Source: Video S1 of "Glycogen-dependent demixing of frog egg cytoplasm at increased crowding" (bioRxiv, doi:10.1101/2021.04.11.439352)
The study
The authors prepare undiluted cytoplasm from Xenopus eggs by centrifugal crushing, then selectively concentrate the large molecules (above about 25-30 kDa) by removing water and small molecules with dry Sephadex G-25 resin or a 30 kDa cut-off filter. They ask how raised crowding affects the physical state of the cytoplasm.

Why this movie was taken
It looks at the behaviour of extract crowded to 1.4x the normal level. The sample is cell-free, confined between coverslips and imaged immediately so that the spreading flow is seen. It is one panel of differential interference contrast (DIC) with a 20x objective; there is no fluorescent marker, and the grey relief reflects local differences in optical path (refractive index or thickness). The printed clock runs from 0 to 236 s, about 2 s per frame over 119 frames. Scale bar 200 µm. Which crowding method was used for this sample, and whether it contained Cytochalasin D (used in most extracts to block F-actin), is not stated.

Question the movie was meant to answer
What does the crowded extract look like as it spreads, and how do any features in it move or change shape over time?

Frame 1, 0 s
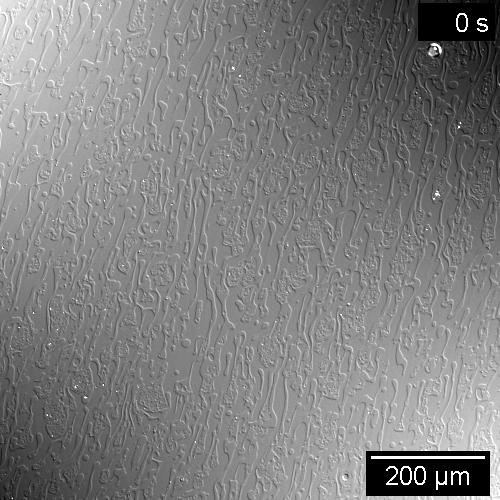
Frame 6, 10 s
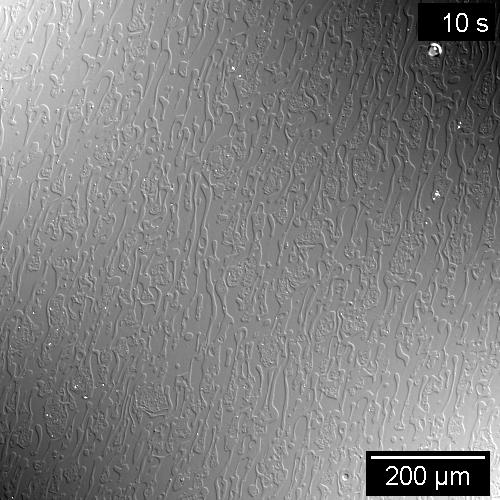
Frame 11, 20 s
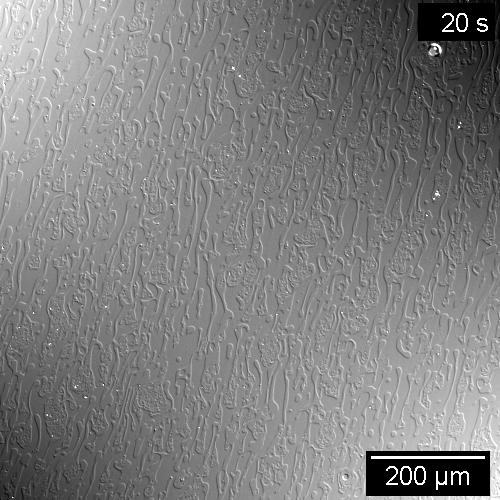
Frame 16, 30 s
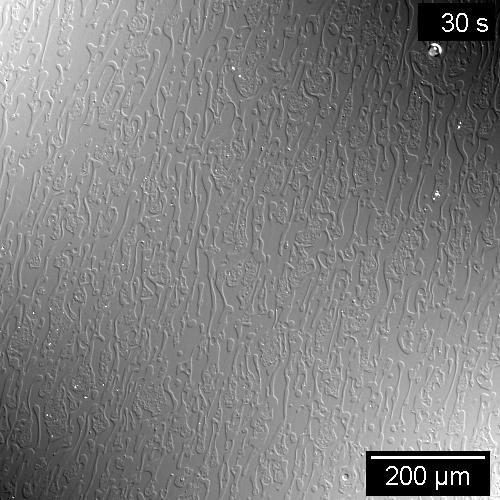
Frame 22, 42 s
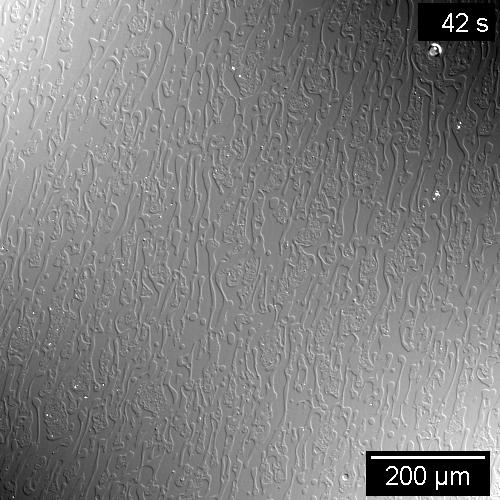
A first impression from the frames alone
Granular material stays clustered and bounded instead of dispersing, suggesting that organelles are sorted between phases. Seen: coarse granular patches persist for 236 s beside optically smooth material, hold their place while smooth domains pass, and in several places have a smooth outline draped around them (clearer from about 132-150 s). Established: extract contains abundant mitochondria and ER-derived membranes. Inference: organelles may partition into, or be trapped by, one phase, so crowding would reorganise membranes as well as soluble protein. Fine unfused droplets or a gel attached to glass remain alternatives.

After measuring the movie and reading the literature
Some grainy clumps stay put while liquids flow
In overcrowded frog-egg cytoplasm, some grainy clumps (6 of 8 picked by hand, but only 6 of 24 places picked by a computer rule) stay fixed for four minutes while smooth liquid flows past; they are probably clustered organelles, and the authors already report that organelles are sorted between the two liquids.

When frog-egg cytoplasm is crowded 1.4-fold it separates into a glycogen-rich liquid (G) and a glycogen-poor, ribosome-rich liquid (R). The first reader noted granular patches that hold their place while smooth domains pass, and suggested that organelles are sorted between the liquids.

The general form of this failed my less biased test. When a rule picked the 24 most granular-scoring places in frame 1, only 6 stayed within 1 px to frame 119 (9 of 200 controls), and their pattern correlation was no higher than control (p=0.22). The rule also picks junctions and specks, so it understates persistence, but several granular places clearly changed. Among eight patches picked by hand, without blinding, six still match at zero shift, five exceed the random 95th percentile, and clipping bright specks leaves this pattern. The two upper-left patches lose their pattern and the large lower-left one is borderline. Surroundings moved at about 0.4-0.7 um/s early and the stage did not drift. So some patches are fixed in a moving fluid. Upward-moving material also crosses or overlies seven of the eight early on. The outline round the large patch is there from frame 1; boundaries around patches were no stiller than elsewhere at three of four frame pairs.

Nothing in the movie identifies the granules, and no organelle dye, membrane-free extract, passivated glass or focus series exists to test identity or cause. Four minutes of persistence is weak evidence for sorting, because micron-sized organelles would hardly diffuse out of a 50 um patch (inference). The paper supplies the evidence in other samples: electron microscopy and NADH autofluorescence put mitochondria at the boundary and in R; proteomics puts mitochondrial and ER proteins in R, in all three replicate panels; and granular DIC patches lie largely in dextran-bright R with dark inclusions. Two refinements follow: mitochondria favour the interface as well as R, and clusters remain after glycogen digestion dissolves the phases.

Best explanation: organelle-rich clumps associated with R (0.75), the fixed ones stuck to glass or jammed in the gap (0.5). Unfused droplets, local precipitate and adhesion without sorting remain possible.

The nearest known paper is the source preprint itself, which reports the sorting. PMC9106579 shows a related principle at stress-granule surfaces. What is left as new is small: some patches are stationary while the liquids flow, with glass adhesion the ordinary explanation. Interest is low.

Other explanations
1. Fine unfused droplets of G in R, without organelles (0.15 as the main cause). For: dark holes inside granular patches in Fig 4J; several patches change their pattern, as liquid droplets could. Against: the fixed patches keep a fine pattern; EM shows real organelle clumps.
2. Precipitate or gel on the glass, not organelles (0.1). For: immobility of some patches. Against: the paper places precipitation above 1.9x; local precipitate is not excluded.
3. Adhesion alone, with no phase sorting in this field (0.15). For: fixed position, flow across the patches, clumps surviving phase dissolution. Against: Figs 4, 5 and S2 show sorting in the same system.
4. Optical, drift or compression artefact (<0.05). Against: specks stable to 0.1 px, speck clipping leaves the result, random windows decorrelate. Visible compression blocks could add a little fixed pattern. Rivals 1-3 overlap and are not exclusive.

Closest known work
Nearest: the source preprint 10.1101/2021.04.11.439352 (opened). Same system and the same organelle sorting; left as new is only that some granular patches stay fixed while the liquids flow, with cause untested. PMC9106579 (opened, passages): tubulin subunits gather at stress-granule surfaces, Pickering-type analysis; the same idea of objects at condensate interfaces, but in cells and without organelle clumps or flow. PMC11237086 (opened, passages): Xenopus extract at varied concentration; cites the preprint with a DOI that may be a later journal version, which I could not read. PMC7759381 (abstract only): organelles and cytoskeleton moving together in egg extract.

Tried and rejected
Rule-based patch choice in frame 1: no excess correlation over control, p=0.22; reported as evidence against a general claim. Boundary-ring test: 3 of 4 frame pairs no different from control; anchoring of boundaries not supported. Chained tracking: pixel-locked to zero even for patches that changed, discarded. Extrema-density map: covers 62% of the field and does not isolate patches; overlap in time exceeds a shifted null (IoU 0.19 vs 0.07 at the strictest threshold) while its area falls (0.198 to 0.124), which cannot be read as dispersal or its absence. Whole-field correlation: 2.8% of area >0.5 between frames 1 and 119, shifted null 0%, but includes debris specks. Early residual motion across patches could come from material above, below or at patch edges; the depth was not resolved.

